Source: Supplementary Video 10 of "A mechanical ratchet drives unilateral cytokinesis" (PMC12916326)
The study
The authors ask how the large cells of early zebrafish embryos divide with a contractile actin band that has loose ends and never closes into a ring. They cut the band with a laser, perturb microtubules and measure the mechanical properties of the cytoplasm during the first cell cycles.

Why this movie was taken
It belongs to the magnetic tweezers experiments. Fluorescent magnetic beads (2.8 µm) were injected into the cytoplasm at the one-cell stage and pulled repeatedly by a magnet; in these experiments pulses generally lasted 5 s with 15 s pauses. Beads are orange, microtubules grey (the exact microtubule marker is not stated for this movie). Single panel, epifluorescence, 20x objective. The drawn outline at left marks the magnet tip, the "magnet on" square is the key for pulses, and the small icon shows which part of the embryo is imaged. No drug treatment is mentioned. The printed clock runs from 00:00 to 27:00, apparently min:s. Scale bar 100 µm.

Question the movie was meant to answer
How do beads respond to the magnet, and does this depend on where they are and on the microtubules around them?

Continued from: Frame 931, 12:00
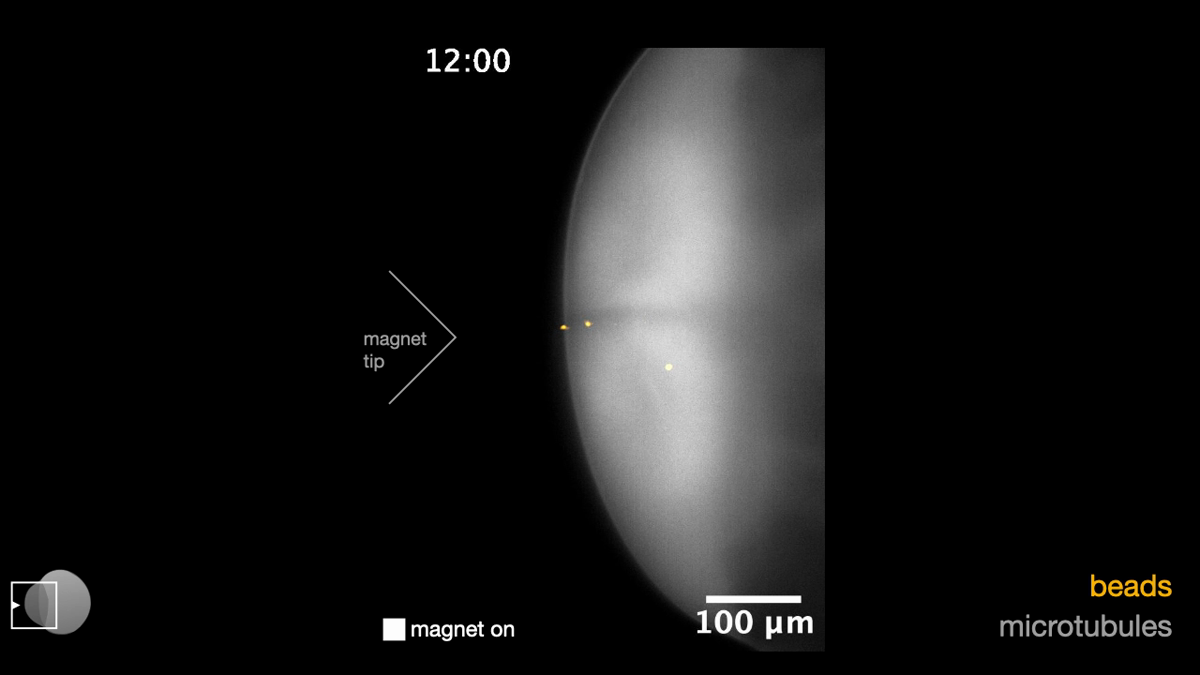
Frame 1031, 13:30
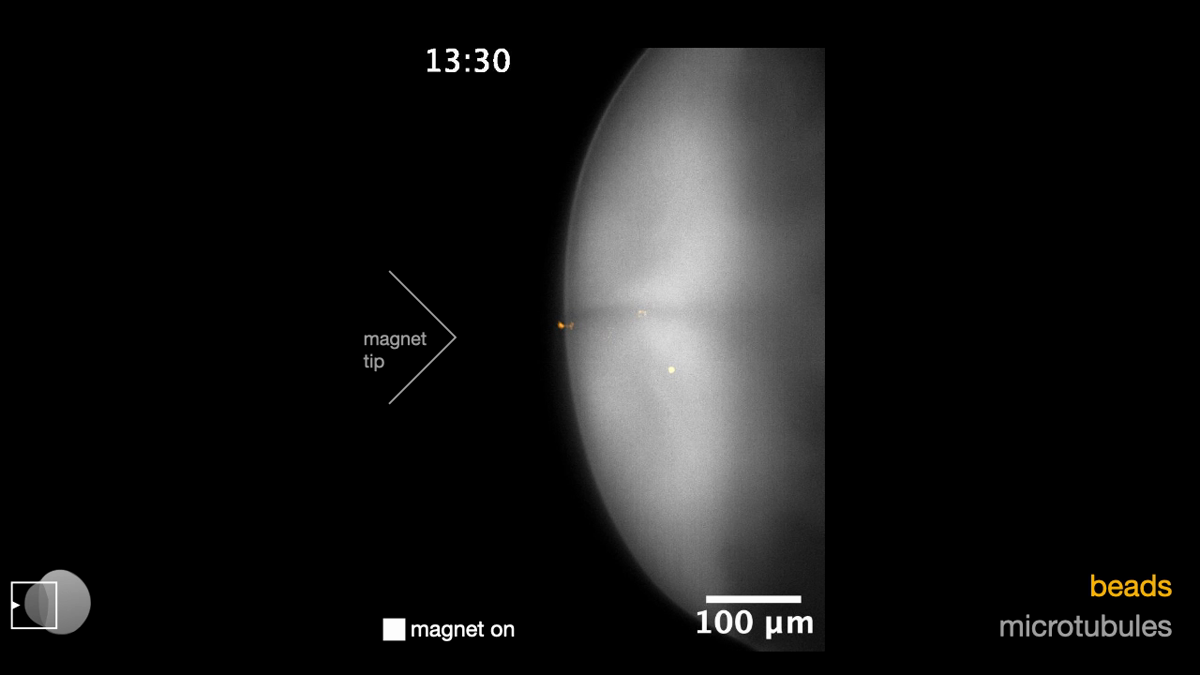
The gap remains a fluid path to the cell edge, while the bead inside the neighbouring aster now barely responds to the magnet. During the pull sampled at 12:20 and 12:30, the middle bead covers its last 25 µm and its signal merges with the leading bead at the edge. The aster bead gains no more than about 1 µm, against about 5 µm in the previous pull, from almost the same distance to the tip. The microtubule network may hold it more firmly, or the slow inward drift of its surroundings may cancel more of the pull.

With the magnet off, faint bead signal reappears about 8 µm inside the edge. The middle bead may have slipped back as the cortex relaxed, or moved in depth. The aster bead drifts about 3 µm inward, probably with its surroundings, since so little displacement was available to recoil.

Another faint signal appears in the gap about 80 µm from the edge, probably a deeper bead coming into focus. The asters still do not merge across the gap, and no furrow indents the edge.

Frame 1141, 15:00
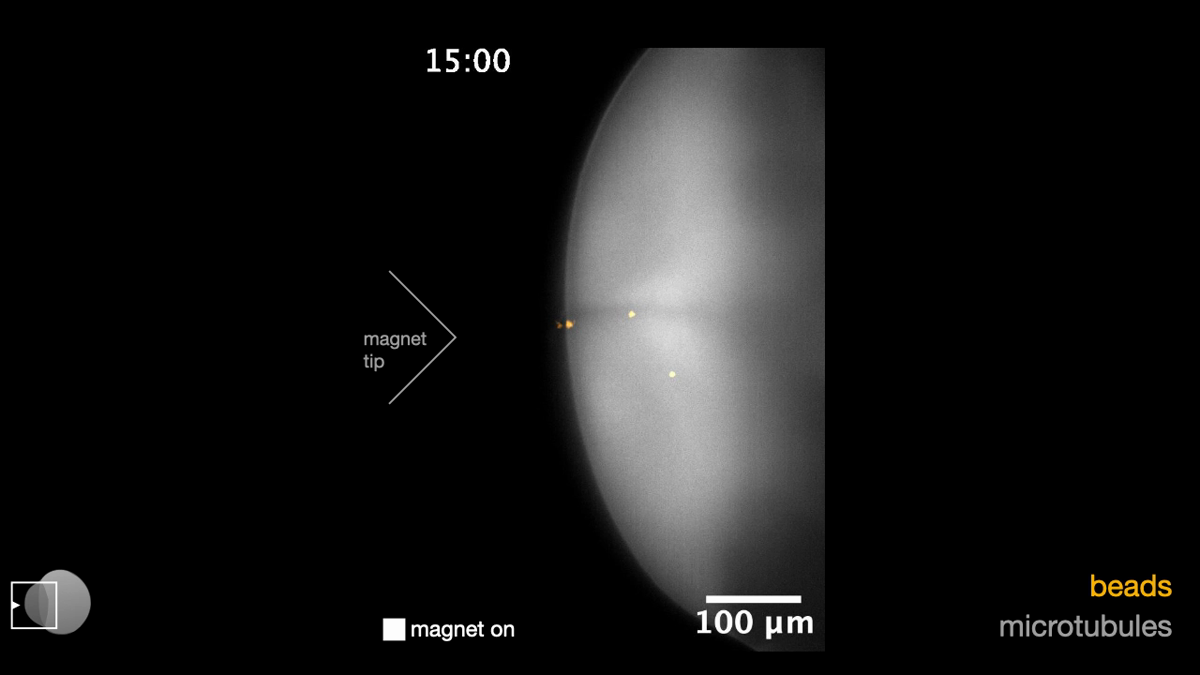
The gap between the asters still yields to the magnet, and the cytoplasm holds little of that movement elastically. The faint gap signal behaves like a real bead: it stays in place before the pull, advances about 12 µm while the magnet is on (14:25 and 14:40), and keeps that gain at 15:00. It brightens as it does so, probably by moving into focus. An even fainter signal seems to travel the last 20–35 µm to the cell edge, where the inner bead signal then brightens, so another bead may have joined those held at the cortex.

The aster bead gains only about 3 µm in the same pull and gives back perhaps 1 µm. It is also farther from the tip, so weaker force contributes. With or without the magnet it drifts about 5 µm away from the midplane, which suggests that outward aster movement or local flow now displaces it more than the pull does.

Microtubule signal becomes slightly more even across the asters, perhaps as arrays reorganise. The gap persists and no furrow indents the edge.

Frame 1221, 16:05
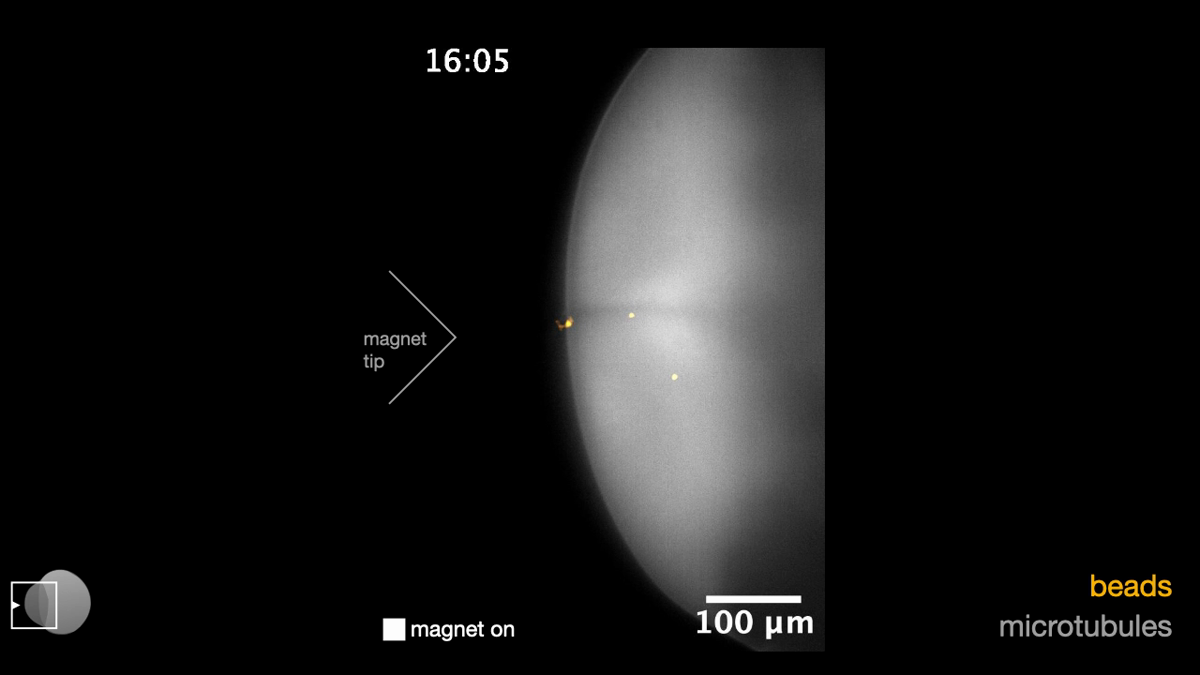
The cytoplasm in the gap stores almost nothing from the last pull. With the magnet off at every sampled moment, the gap bead stays within about 1 µm of where it stopped, against its roughly 12 µm advance. It has no cortex to hold it there, so it is better evidence of viscous, non-recoiling cytoplasm than the beads at the edge. It dims slightly, probably by moving out of focus.

The aster bead creeps steadily about 3 µm away from the magnet and a similar distance from the midplane. The retreat roughly cancels what remained of its small gain, which would fit slow elastic recovery of the microtubule network. The equal sideways motion, however, points to transport with the aster or local flow, and the two cannot be separated here.

The edge beads shift only slightly within their cluster and stay at the cortex. The microtubule-poor band persists, and no furrow indents the edge.

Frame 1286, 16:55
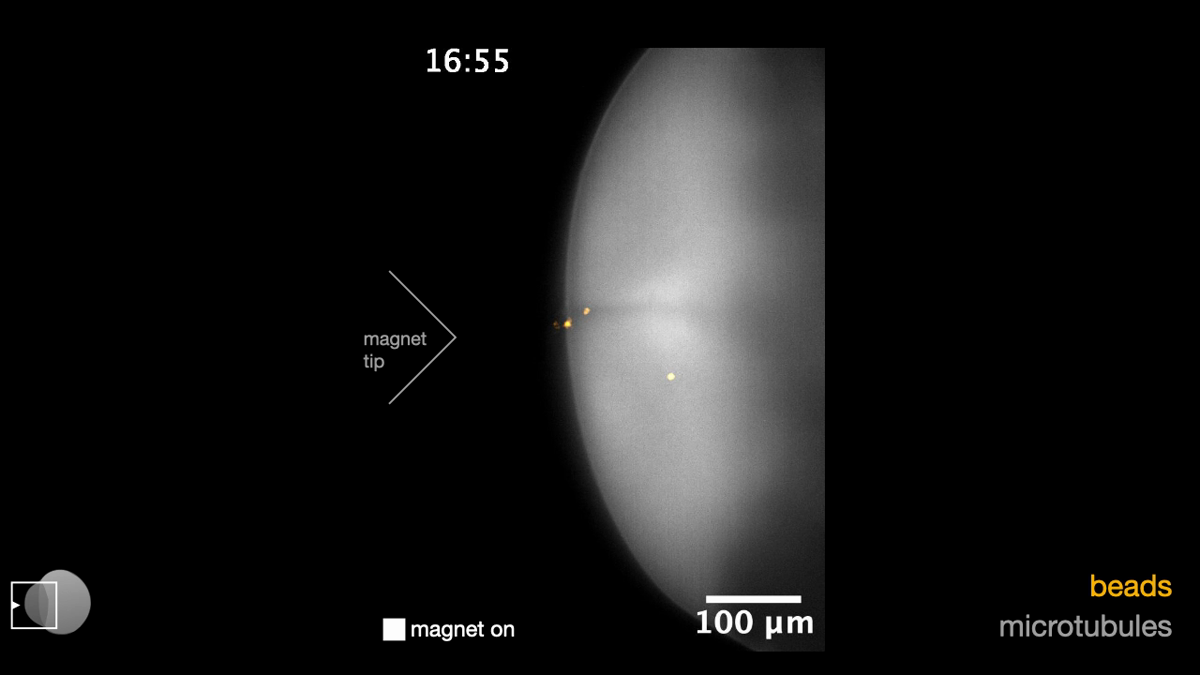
The gap between the asters remains a viscous path, while the aster again allows little movement under the same pull. With the magnet on at every sampled moment from 16:15 to 16:40, the gap bead travels about 47 µm, speeding up from about 1 to 2 µm/s, and stops about 20 µm short of the cell edge. It holds that gain at 16:55 with the magnet off, away from the beads at the cortex. Its previous gain was about 12 µm in a pull of the same length, about 30 s; stronger force nearer the tip could contribute to the increase, as could further softening of the gap or release from material that held it.

The gap bead follows the microtubule-poor band rather than veering toward the tip, so the flanking asters or local flow probably guide it.

The aster bead advances only about 4–5 µm and gives back perhaps 1–2 µm, now without clear sideways drift. This would fit weak elastic recoil, although slow inward transport is not excluded, the change is near the tracking limit and its pull is weaker.

The asters remain separate, with no furrow.

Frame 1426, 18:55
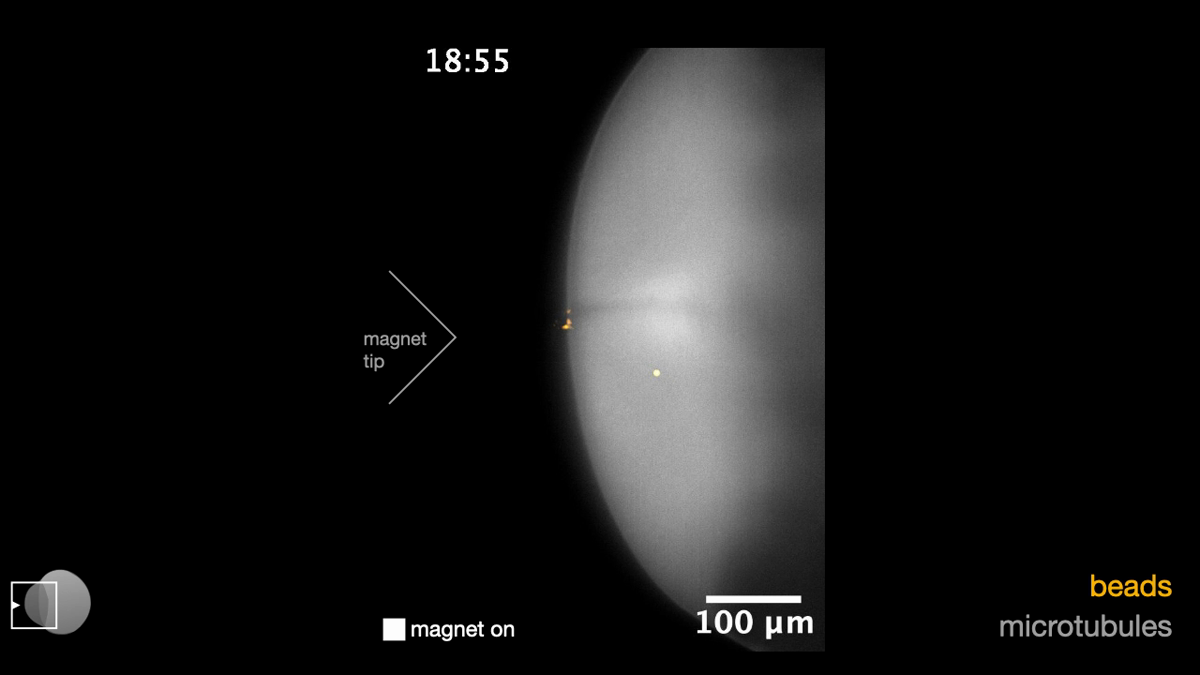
The cytoplasm around the aster bead is softening as the asters lose microtubules, while the gap remains an open path to the cortex. With the magnet off until 18:00, the aster bead retreats only about 2 µm, in line with the small backward drift noted before. In the next pull (on at 18:15 and 18:35) it advances about 12 µm, and by 18:55, with the magnet off, about 17 µm, against 4–5 µm in the previous pull. It starts from nearly the same distance to the tip and the pulls last equally long, about 30 s, so neither explains the gain.

Microtubule signal in the bodies of both asters keeps falling, to within about a tenth of their peak excess over the cytoplasm seen in mitosis, while the flanks of the gap keep their brightness. Bleaching should dim both, so microtubules are probably being lost from the asters selectively. In other early embryos, interphase asters disassemble before the next mitosis; no spindle is resolved yet. Recoil from this pull remains untested.

The gap bead creeps about 3–4 µm toward the edge with the magnet off, probably in local flow, then covers its last 15–20 µm under the pull and joins the cortical beads. The asters remain separate, with no furrow.

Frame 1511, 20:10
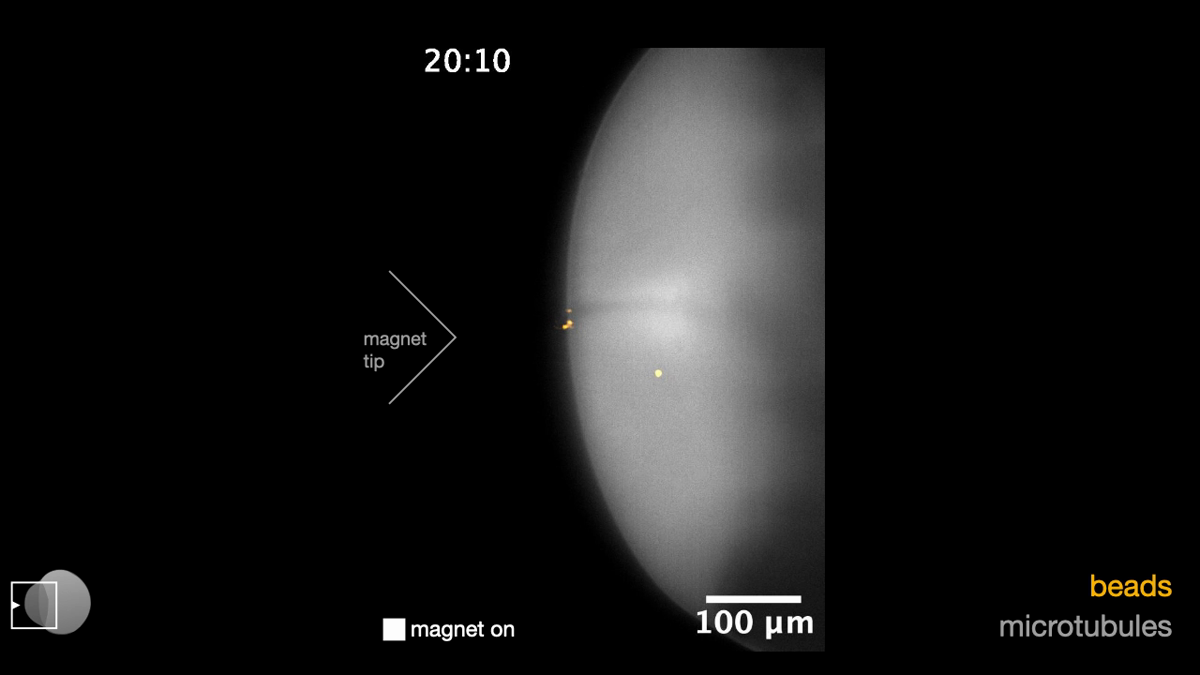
The cytoplasm around the aster bead kept almost all of its last displacement, so it now behaves more like a viscous fluid than an elastic network. With the magnet off at every sampled moment, the bead slips back only about 1–2 µm from its roughly 17 µm advance and shows no clear sideways drift. Earlier in the asters' growth it lost nearly all of a 5 µm gain, though transport may have caused that. The small retreat supports the softening suggested at 18:55. Fewer or less connected microtubules around the bead would explain it, although a pull that made the network yield irreversibly, or the bead's new position in the aster, could also contribute.

Microtubule loss is measurable: signal in the bodies of both asters falls by about another 2% and is now close to its level during the earlier mitosis, while the zones flanking the gap stay as bright as before. The microtubule-poor line between those flanks is still visible but fainter than at its clearest. No spindle has formed. The edge beads only shift slightly within their cluster at the cortex, and no furrow indents the edge.

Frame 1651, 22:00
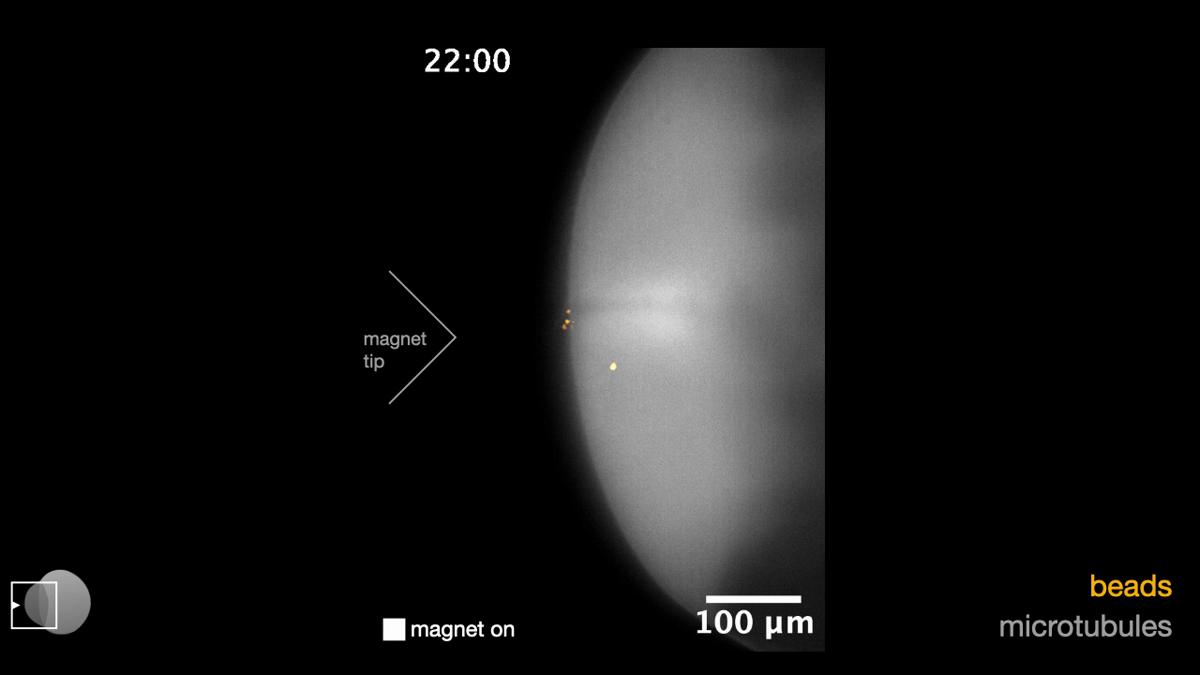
The cytoplasm around the aster bead has softened further and now yields about as readily as the gap did earlier. In the new pull (on at 20:25, off by 20:45) the bead advances about 50 µm, against about 17 µm in the previous pull and 4–5 µm before that. It started only slightly nearer the tip and the pulls last equally long, so local softening is the likelier main cause. Its path bends about 9 µm toward the tip's axis, as expected if the magnet rather than the aster now sets its direction.

With the magnet off it slips back no more than about 1–2 µm by 21:05 and then stays put, about 40 µm inside the cell edge. The cortex is too far away to be holding it, so this is viscous behaviour. Microtubule signal in the bodies of both asters drops slightly below its level during the earlier mitosis, while the flanks of the gap stay bright and brighten near the cell edge. The asters are therefore probably being dismantled while a midplane array remains, as would fit approaching mitosis, though no spindle is visible. The gap is fainter but still present, the edge beads stay at the cortex, and no furrow indents the edge.

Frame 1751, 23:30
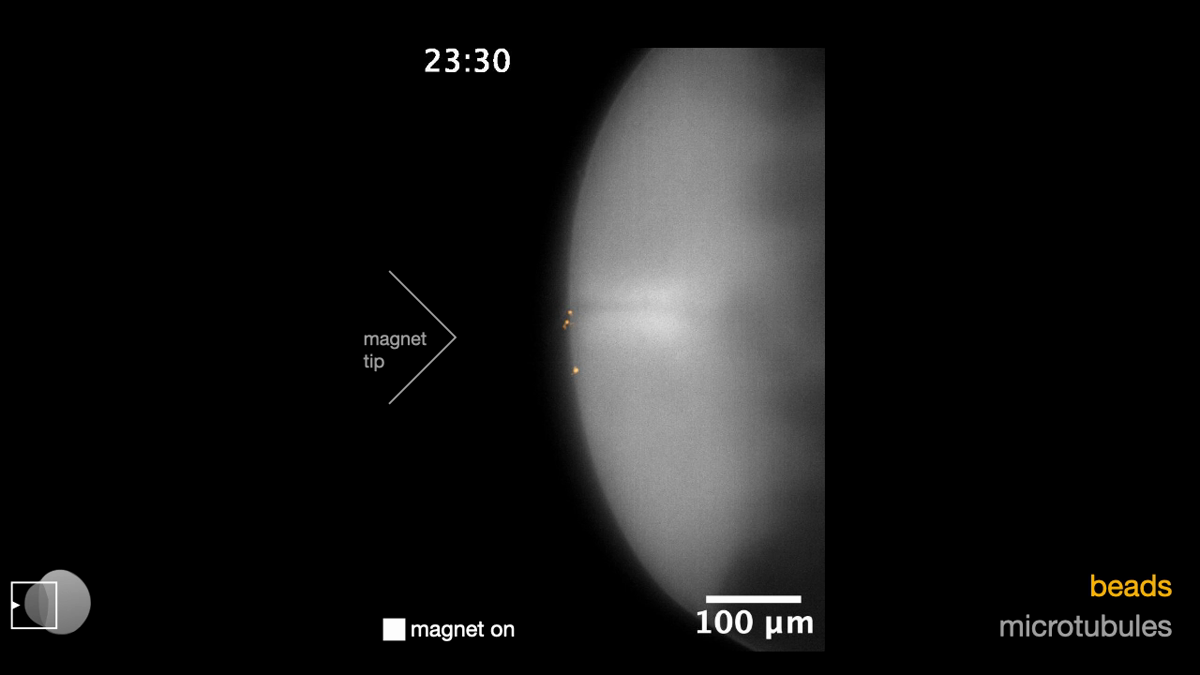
The cytoplasm of the former aster now yields all the way to the cortex. In the new pull (on at 22:20 and 22:30, off by 22:45), the aster bead covers its last 40 µm or so, moving at about 1.2 µm/s between the two magnet-on samples, and reaches the cell edge. This path lies outside the microtubule-poor gap, so fluid-like transport is no longer confined to the gap. Microtubule signal in the aster bodies is still falling, so the network there is probably too sparse or poorly connected to hold a bead, although the pull is also stronger near the tip.

The bead does not veer toward the tip's axis but slips about 3–4 µm away from it, which weakens the earlier suggestion that the magnet alone sets its direction; local flow or remaining structure may contribute. It then stays put for 45 s with the magnet off, but the cortex may be holding it, so this says little about recoil.

The bright flanks of the gap persist and strengthen near the cell edge. They may be a furrow microtubule array, which in other zebrafish embryos forms beside the furrow and lasts into the next cycle (PMC2686166). No spindle or furrow is resolved.

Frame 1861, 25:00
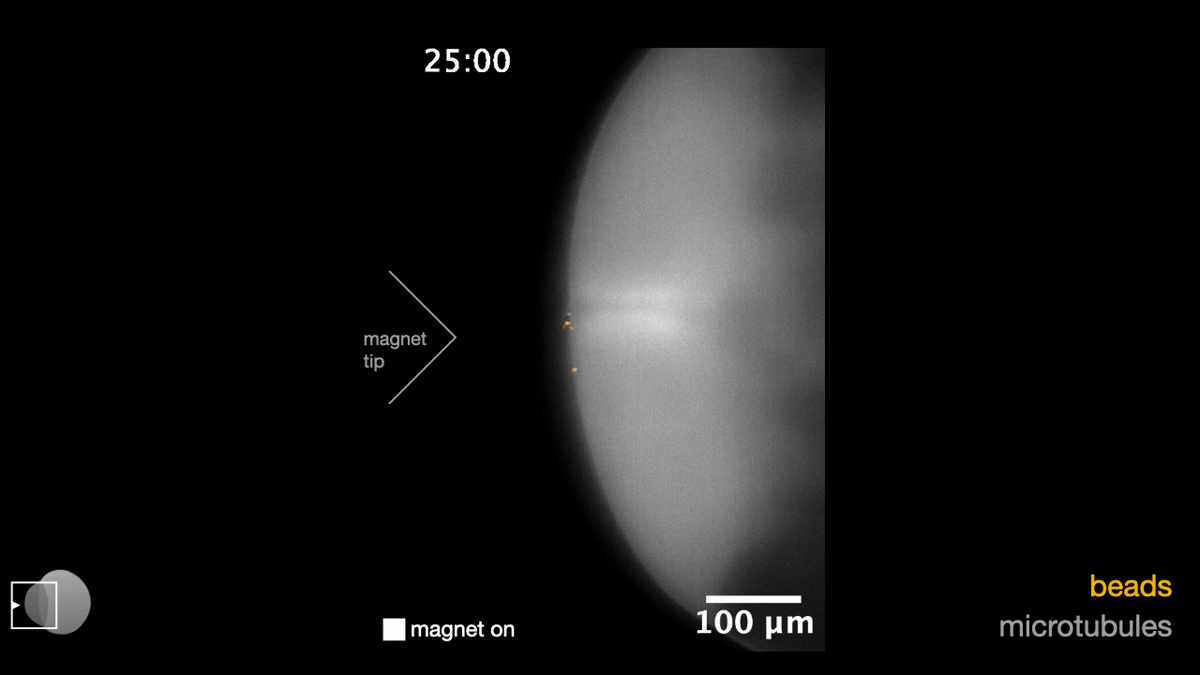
The embryo's interior mechanics go untested in this interval, because every bead now visible already lies at the cortex. With the magnet on at 24:30 and 24:40, none moves more than about 1–2 µm toward the tip, whereas the former aster bead crossed about 40 µm in the previous pull. The cell edge has stopped the beads, and that says nothing about whether the cytoplasm has stiffened again.

The cortex still allows some sliding: during the pull, the uppermost bead shifts about 3 µm along the edge toward its neighbours and the tip's axis, and stays there at 25:00 with the magnet off. The sideways part of the pull, or attraction between magnetised beads, could drive this. The former aster bead does not slide detectably, so it may be more firmly lodged or feel a weaker sideways force.

Microtubules are increasingly confined to the midplane: the flanks brighten next to the cell edge while the aster bodies dim further, and the gap between the flanks grows fainter. This would fit assembly or packing of a furrow array as the interphase asters are dismantled. No new spindle is resolved, so mitosis itself remains unconfirmed, and no furrow indents the edge.

